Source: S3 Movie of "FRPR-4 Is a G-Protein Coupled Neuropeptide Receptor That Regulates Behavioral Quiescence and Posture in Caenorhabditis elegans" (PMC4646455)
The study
The authors work with the nematode Caenorhabditis elegans. They study FRPR-4, a predicted neuropeptide receptor, and FLP-13 neuropeptides. They change the activity of the genes frpr-4 and flp-13 and examine the behaviour of the animals, including locomotion, feeding and the shape of the body during crawling.

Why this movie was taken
It is the wild-type reference for movies of strains with altered genes. One first-day adult of the wild-type strain N2 is on an agar surface without bacterial food (unseeded). There is a single panel, in transmitted light with no fluorescent marker; the worm appears dark on a grey background. According to the methods, worms were filmed for at least 2 min with a monochrome camera on a stereomicroscope, and body-bend angles were measured from lines drawn between the peaks of opposite bends. The movie is played at 16 times real speed. The frame interval and scale are not given, and no clock is printed. The label "Wild Type (N2)" is shown in the first frame.

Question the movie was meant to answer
How does a wild-type adult move, and what shape do its body bends take, on agar without food?

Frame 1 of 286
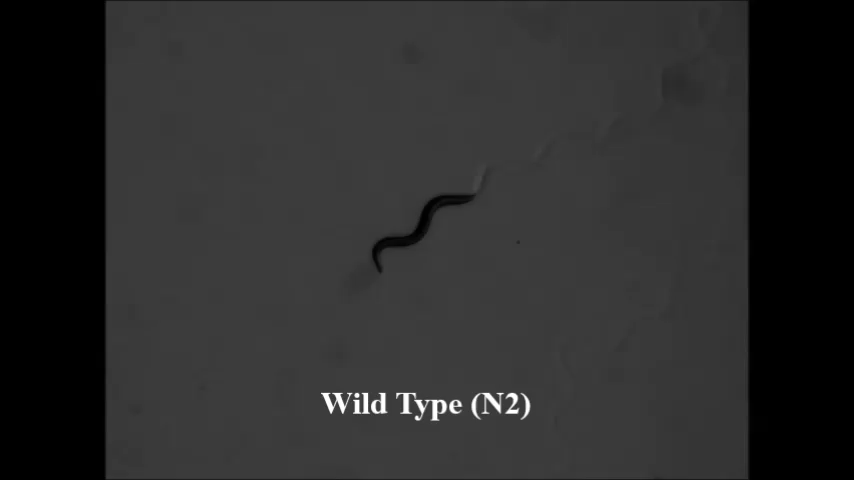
This wild-type adult is a muscle-and-nerve wave generator, and its body is now held in the shallow S of ordinary crawling. *C. elegans* lies on its side on agar, so its dorsal and ventral body-wall muscles bend it within the plane of the surface. From other work, cholinergic motor neurons contract muscle on one side while GABAergic neurons relax the opposite side (PMC6173582). Stretch-sensitive coupling passes each bend along the body, with command interneurons selecting forward or backward travel. Fluid pressure and the elastic cuticle oppose the muscles, and the groove pressed into the agar resists sideways slip, turning bending into thrust.

The body carries about one and three-quarter waves of moderate, rounded bends, with no deep coil and no straight, slack segment, so muscle tone appears well balanced. A wavy track continues from the finer-tipped end, which is therefore probably the tail. The blunter, hooked end would be the head, starting a new bend, although one frame cannot prove movement.

FLP-13 peptides are known to promote quiescence, and FRPR-4 is a candidate receptor for them. With both genes intact and no food to slow the worm, this animal sets the normal bend depth and activity against which altered strains are judged.

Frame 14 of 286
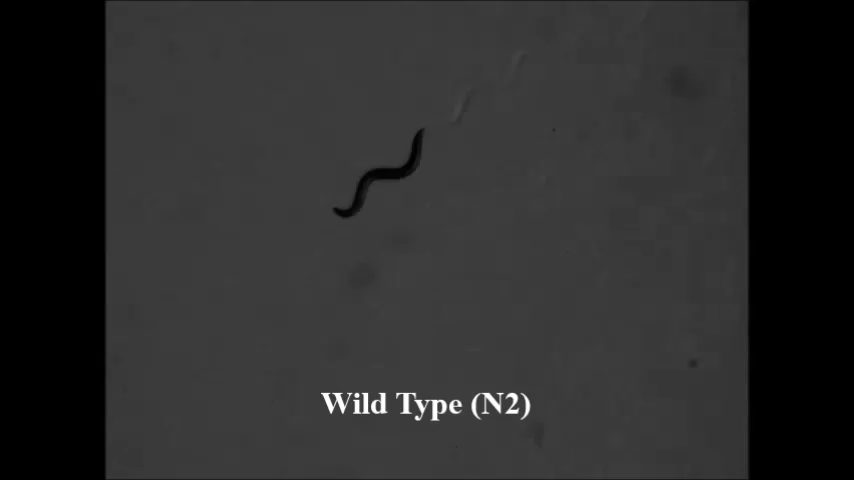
The worm is crawling steadily forward, which confirms that the hooked end is the head. It leads throughout, swinging to one side, then the other, for about one and a half cycles (roughly nine frames each), while the tail leaves a fresh track. The plate was repositioned twice, so agar marks, not the field edges, show its progress.

Against those marks, each bend stays almost fixed while the body threads through it. In the worm's own frame, the bend therefore travels from head to tail at nearly the speed of forward progress, meaning little slip in the groove. Alternating dorsal and ventral contraction probably starts each bend at the head, with B-type motor neurons relaying it backward, as known from other work.

Bend depth stays moderate, and neither reversal nor pause is evident. Without food, this wild-type animal is sustaining forward travel, possibly reflecting search or dispersal; the locomotor pattern alone cannot reveal FRPR-4 or FLP-13 activity.

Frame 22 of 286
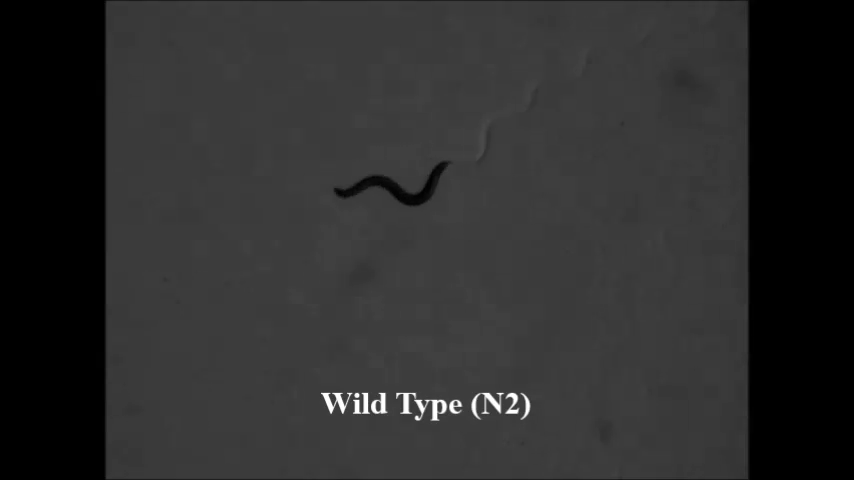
The worm is steering while it crawls, veering gradually from its earlier diagonal course by roughly 25–30° with no pause, reversal or deep turn. The head completes about one full swing, hooked at the start and hooked the same way again at the end, so the rhythm holds near the earlier pace. The swing toward the new course reaches farther than the return swing, and the rest of the body follows the redirected path.

One bend can be followed throughout: it forms just behind the head, passes midbody and ends in the rear third, staying rounded and of moderate depth. The tail exits along the groove cut earlier, again indicating little slip.

A small imbalance between dorsal and ventral neck contraction probably biases each cycle. In other work, head motor neurons such as SMB and SMD shape such gradual curves. Without a known gradient, this could be sensory steering or spontaneous wandering during search.

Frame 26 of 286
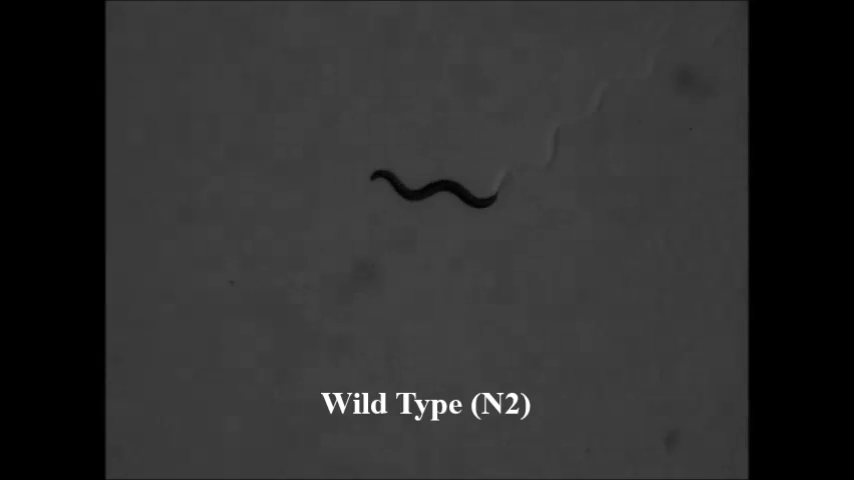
The worm keeps crawling forward and veers a little further the same way, each head swing still becoming a body bend. The head first lifts toward the inside of the turn, then its tip hooks back to the other side. This half-swing takes about four frames, matching the earlier rhythm. The bend it leaves in the neck moves into the anterior third while the bend ahead of midbody passes just behind it and the rear bend reaches the tail.

The plate is shifting, but against marks on the agar the crest and trough of the midbody barely move, and the body gains roughly half a wavelength during the half-cycle. That is nearly slip-free crawling, so muscle work goes into thrust. Between head hook and tail, the body now carries slightly more than one and a half waves.

Each segment probably bends when it senses bending in the segment ahead; in other work, B-type motor neurons provide this proprioceptive relay. The head's larger inward swing fits a continuing dorsal–ventral bias, though its sensory cause remains unknown.

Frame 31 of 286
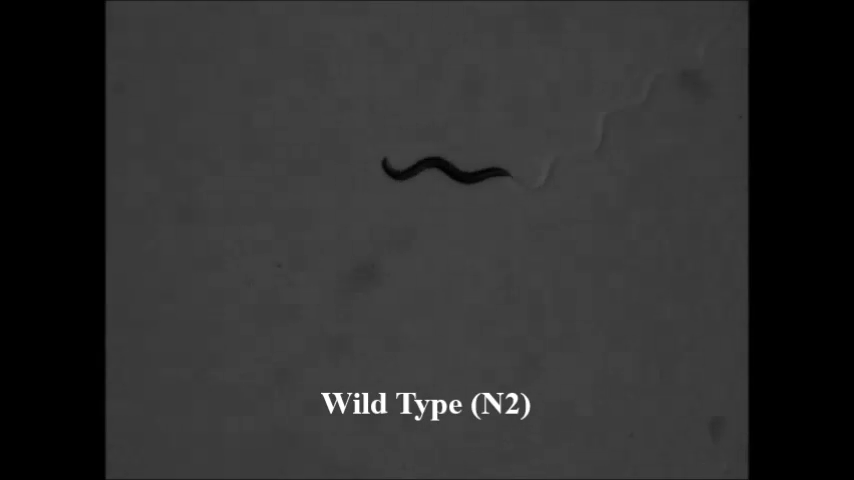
The worm completes the opposite half of its head cycle while crawling forward, so the head has now handed the body one bend to each side within about nine frames. From its hook toward the outside of the earlier turn, the head sweeps farther that way, straightens, and then curls back toward the inside, leaving a new bend behind it. The rear bend slides off the tail into fresh groove.

Against that groove, the worm gains about a third of its head-to-tail distance and the older bends stay nearly in place. The plate's shift hides this progress, but there is no reversal. This supports low slip and one rhythm shared by head and body.

Compared with the same head phase one cycle earlier, the body axis has turned about 20° further toward the inside. The veer therefore continues, perhaps a little more gently, probably because the inward head swing still outweighs its return. The tail-end bend looks shallower than the one near the head. In other work, bending often weakens toward the tail, but this single posture cannot establish that here.

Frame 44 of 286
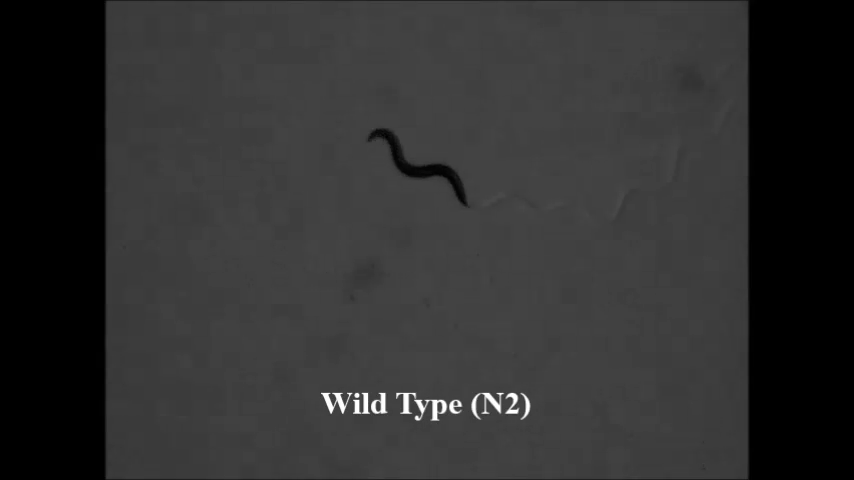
The worm turns further toward the inside of its earlier curve while still crawling forward. Its head drives well into the turn, standing almost across the old course, before curling back. One head cycle later it repeats this reach, and the body axis ends about 30° from the straight stretch of track behind it.

The rhythm stays at eight to nine frames per head cycle, so the worm steers by changing the balance of its bends rather than their pace. A stronger or longer contraction of the neck muscles on the inner side, probably set by head motor circuits, would do this.

The first deep bend moves from neck to midbody to tail and leaves in about 12 frames, as expected for roughly one and three-quarter waves along the body. It stays rounded near the tail, weakening the hint that bends fade rearward. The worm gains about one body length along its groove, without pause or reversal.

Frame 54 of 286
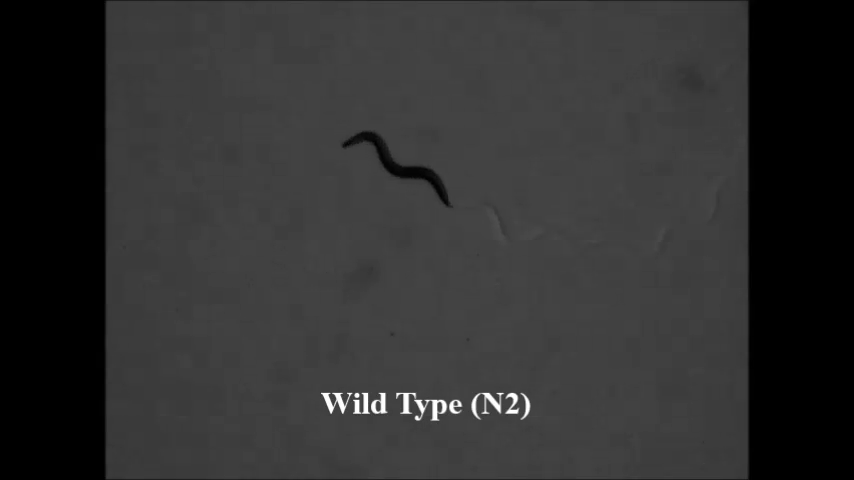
The worm settles onto its new heading and crawls straight, with head swings to the two sides now nearly balanced. After its hook toward the outside of the earlier turn, the head straightens, curls inward until it stands almost across the course, then swings back out. That cycle takes about nine frames, and the body axis ends within several degrees of where it began. A deep inward reach is therefore not enough to turn the animal. The veer stops when the return swing matches it, probably because dorsal and ventral neck-muscle drive is again close to equal.

Measured from the kink left in the groove, the tail advances by about one body wavelength during this single cycle, roughly half the head-to-tail distance. One wave per wavelength travelled is what nearly slip-free crawling predicts. The head-side bend passes to just behind midbody and stays rounded. No pause or reversal interrupts the run, so this wild-type worm keeps its rhythm and bend depth whether turning or going straight.

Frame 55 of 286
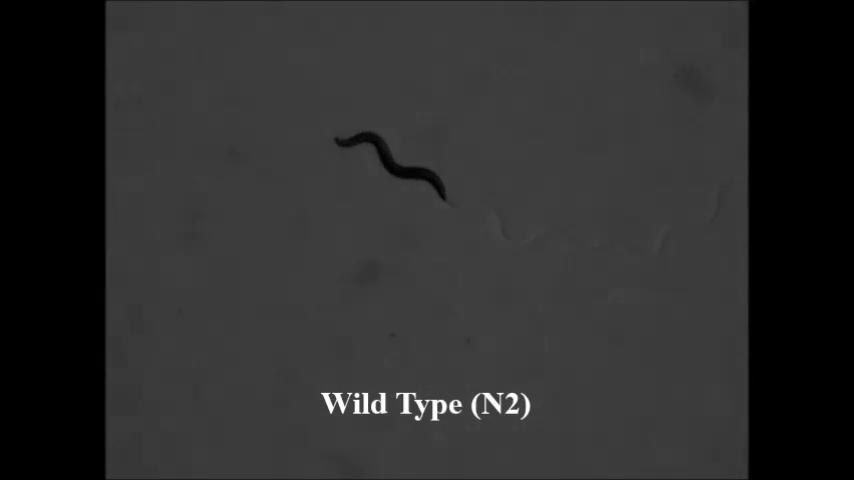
The worm begins its next inward head swing while the rest of the body keeps crawling along the path already set. The head was hooked toward the outside of the earlier turn. Its tip now lifts back toward the inside, leaving a small new bend just behind the nose. The reversal starts at the very front, so the muscles near the nose have probably switched sides before those of the neck. In other work, head and neck muscles receive input from nerve-ring motor neurons, which could produce this lead.

The agar marks stay still over this step, so progress can be read directly. Head and tail both advance by roughly 6–8% of the head-to-tail distance, while the crest behind the head and the midbody trough hardly move. That matches about one-ninth of a cycle at the earlier pace and again indicates little slip. One frame is too short to show any change in heading.

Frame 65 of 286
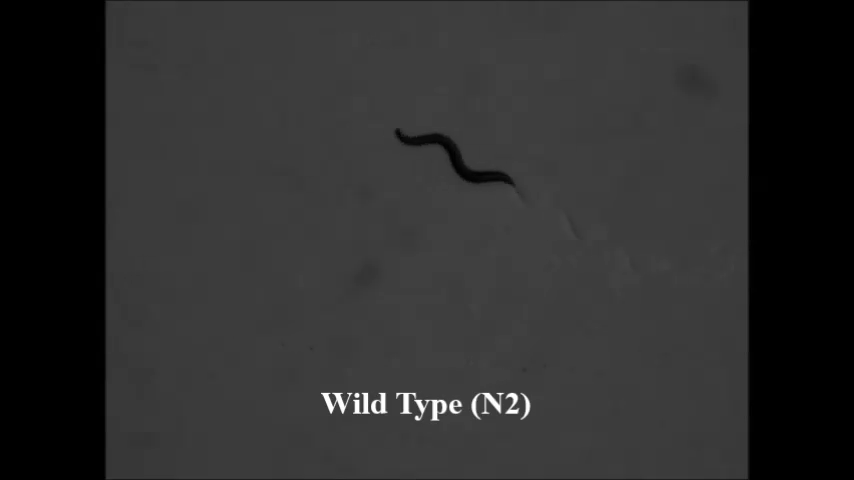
The worm completes just over one more head cycle on an unchanged course, and its nose tip again reverses ahead of the neck, now in both directions. The small inward lift seen earlier grows until the head stands steeply across the course. The tip then flips outward while the neck is still bent inward, the rest of the head follows, and finally the tip lifts inward again. This strengthens the idea that each bend starts at the very front, probably as nerve-ring motor neurons switch the foremost muscles before the neck muscles.

The rhythm stays near nine frames. The bend that lay behind the head at the start passes midbody and is now close to the tail, still rounded. Against the groove, the tail gains about one wavelength, so slip remains low. Wave spread from head to tail thus keeps pace with forward progress, probably through the proprioceptive relay proposed earlier, without pause or reversal.

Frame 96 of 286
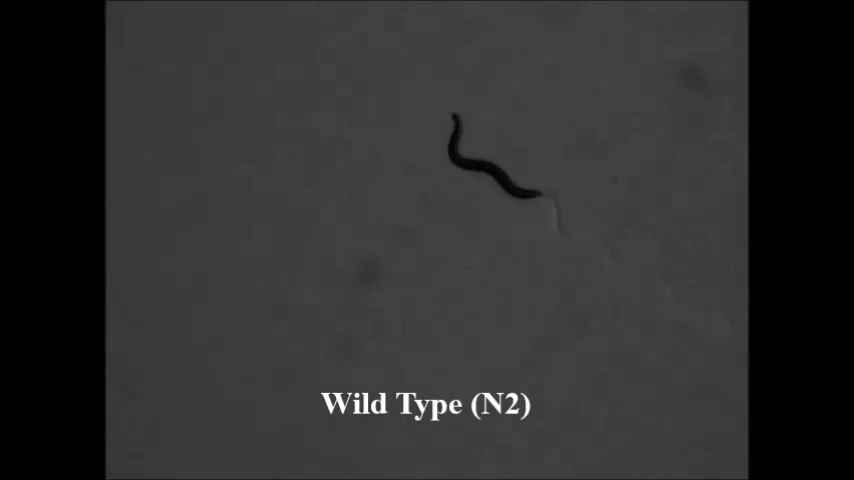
The worm continues its forward run, and one unusually deep bend shows how faithfully the body reproduces what the head starts. The head reaches steeply inward, leaving a steep limb in the anterior body. This limb passes through the rear half to the tail and finally appears as a strongly curved groove behind it, still steep after about 16 frames. The shallower bends around it stay shallower. This would fit a relay in which each segment copies the curvature ahead of it, but the groove could also guide the rear body passively; the movie cannot separate these.

The head's outward hook with its nose tip lifting recurs after 26 frames, consistent with three cycles of just under nine frames. In matched phases the body axis has veered inward by only about 5–10°, so the deep reach was again mostly offset by return swings. The tail leaves a forward track, with no reversal or pause visible.

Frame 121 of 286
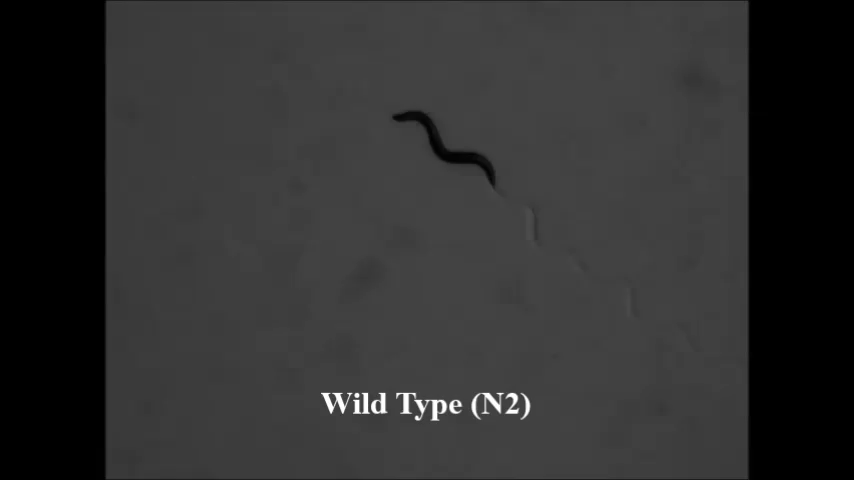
The worm's head varies how far it reaches inward from cycle to cycle, and its body preserves those differences during a nearly straight forward run. The steep inward limb in the anterior body reaches midbody within about eight frames and the tail after about 13, then remains as a steep groove behind it. That groove and the older steep one lie about two wavelengths apart with a shallower limb between them, so such a deep bend has recurred. Varying drive from head motor circuits probably sets each reach, and the relay or the groove reproduces it.

The worm also slows. Its head cycle lengthens to about 10–11 frames, and around frames 117–121 the body slides only about half as far per frame as usual. Measured from the older groove, the tail advances about 1.3 head-to-tail distances in 25 frames, still close to one wavelength per cycle, so rhythm and travel slow together and slip stays low. A weaker drive to the wave generator would do this, although uneven frame timing could imitate it. With no visible reversal, full pause or sustained turn, wild-type bend depth looks like a range rather than one fixed angle, which matters when judging altered strains.

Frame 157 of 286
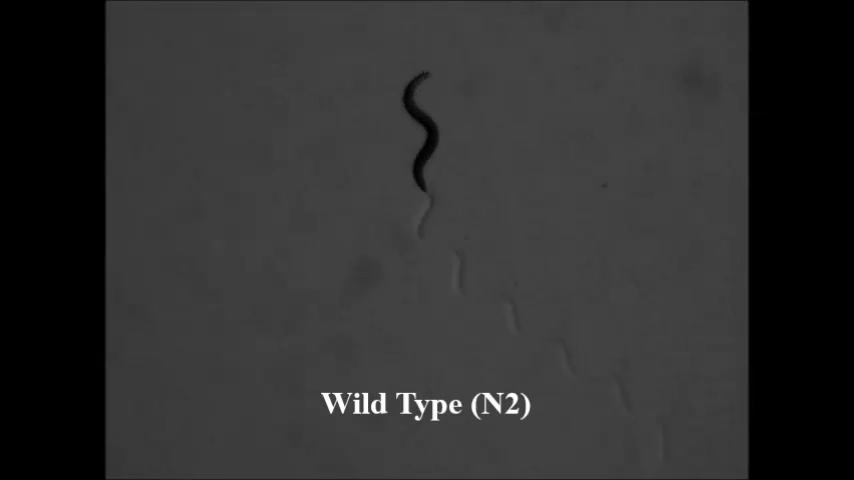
The worm ends its nearly straight run with a sharp forward turn, swinging about 55–60° toward the same side as its earlier veers. For the first 18 frames the axis drifts only slightly. The head then reaches deeply inward, and this time the outward return brings it only back near the new course, with little more than the nose hooking outward. A new inward swing follows, and the tail is soon cutting groove along the new line. Earlier deep reaches were mostly offset by the return swing, so the uncompensated cycle is what redirects the animal. Head motor circuits probably favoured one set of neck muscles over one or two cycles, whether spontaneously or from an unseen cue.

The body passes through the corner without coiling, unlike the omega turns described in other work, and no reversal is evident. Through the corner, at about frames 140–153, two head cycles take only six to seven frames each, and the body slides nearly one and a half times as far per frame. The tail advances between four and five wavelengths in 36 frames, so slip remains low. The worm probably speeds its wave generator as it turns, unless the frames are unevenly spaced. Its ordinary bend shape persists.

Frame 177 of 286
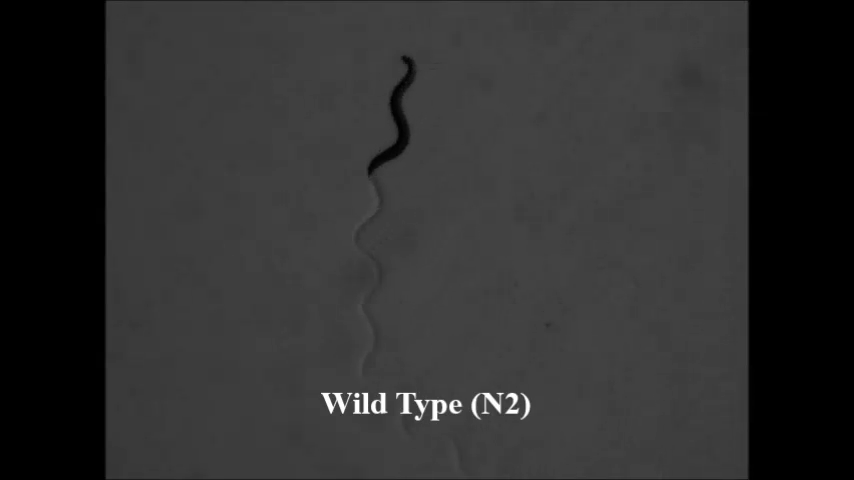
The worm leaves its sharp corner in a forward run that still curves gently inward, because its inward head swings remain stronger than their returns. In matched head phases about 17 frames apart, the body axis veers only another 10–15°. The abrupt bias of the corner has therefore eased without fully disappearing, probably because dorsal and ventral neck drive has moved back toward balance.

One cycle shows this directly. The head reaches steeply inward, then the nose tip flips outward first and the head follows, but its return barely crosses the new course. The steep limb passes down the body and reaches the tail about ten frames later, with a shallower limb ahead of it. Bend shape is thus unequal on the two sides even during ordinary crawling.

The tail gains about 1.3 head-to-tail distances, slightly more than two wavelengths, in 20 frames. The head cycle is back near nine frames after the faster corner, slip stays low, and no reversal or pause follows the turn.

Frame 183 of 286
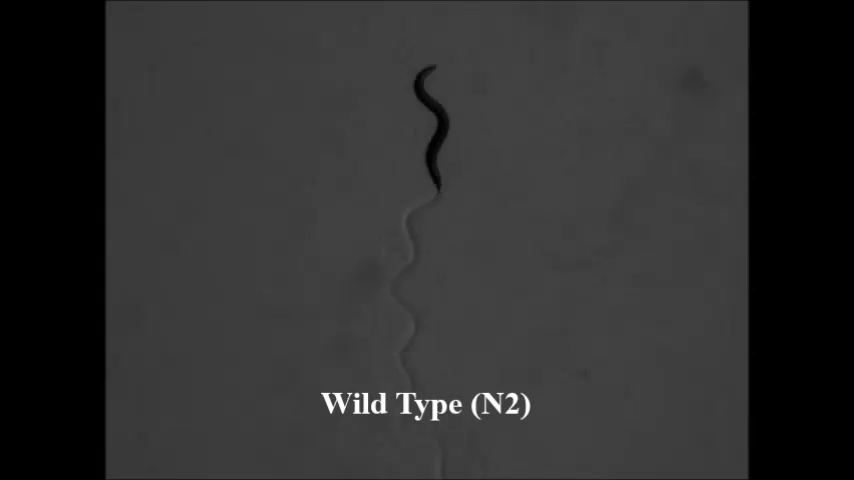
The worm now makes a stronger outward return swing, so the inward bias that carried it out of the corner has at least paused. After the nose tip flips outward, the head follows and reaches well across the recent course for about three frames, rather than barely crossing it. The tip then turns back first and curls inward, starting the next bend. Neck drive has probably moved toward balance between the dorsal and ventral sides. The anterior body now bears slightly outward of the recent curve, but two-thirds of a cycle cannot show whether the heading will hold.

The steep inward limb slides off the tail and remains as an angled groove, while the crest just behind the head becomes an anterior-to-midbody bend that barely moves against the agar. Although plate movement makes the animal seem to drop back, the tail gains about 0.4 of the head-to-tail distance along its groove in six frames. That matches two-thirds of a wavelength, so rhythm and low slip persist, without reversal or pause.

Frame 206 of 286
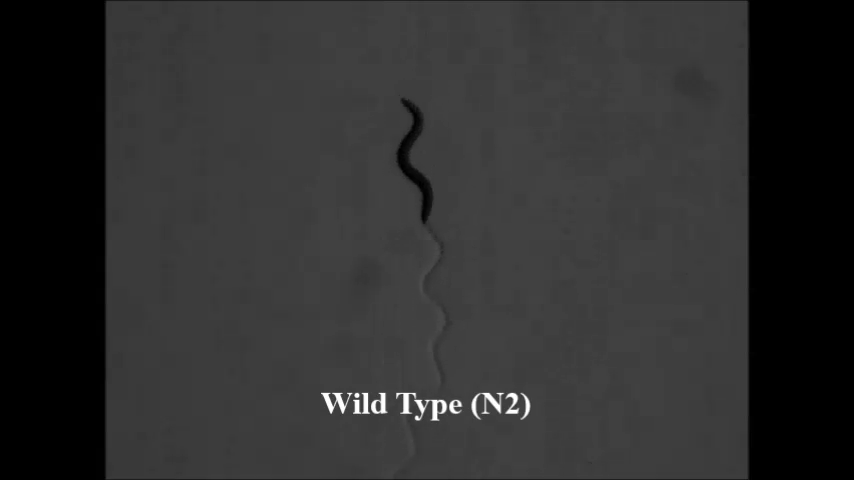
The worm has ended its inward curve and now veers slightly outward. In matched head phases about 19 frames apart, with the head hooked inward each time, the body axis shifts outward by only about 5–10°, so the outward swing I left open last time did hold. The asymmetry of the swings has reversed: one inward swing is brief and shallow, and the next outward swing carries the head far across the course before it curls back inward. Neck drive has probably shifted from favouring one side to slightly favouring the other, as would be expected if head circuits adjust the dorsal–ventral balance cycle by cycle.

The steep outward limb left by that swing reaches the rear half within about eight frames, again reproducing the head's reach. Two cycles take about 19 frames, close to the earlier rhythm, and over the interval the tail moves roughly 1.4 head-to-tail distances beyond the old steep groove. Slip remains low, with no visible reversal or pause. This wild-type worm can steer either way without changing its gait.

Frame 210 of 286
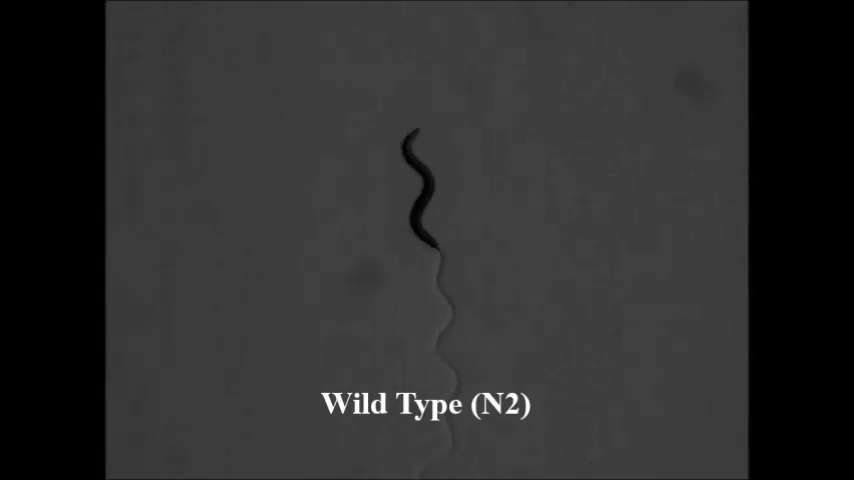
The worm makes the opposite half of its head cycle, swinging from an outward reach to an inward hook while crawling forward. The head first finishes reaching outward. The nose tip then straightens and flips inward while the neck still points outward, and the front of the head follows, leaving a new bend behind the nose. This takes about four frames, so the nine-frame rhythm holds, and the tip-first sequence again suggests that the foremost muscles switch sides before the neck muscles.

The bend behind the head moves toward midbody, and the midbody bend enters the rear third. A shallow inward bend slides off the tail and remains as a weakly curved piece of groove, probably the trace of the earlier brief inward swing. The body thus preserves small bends as well as deep ones.

Despite plate movement, the tail gains about half a wavelength along the groove in this half-cycle, so slip stays low. There is no reversal or pause, but opposite head phases cannot show whether the outward veer continues.

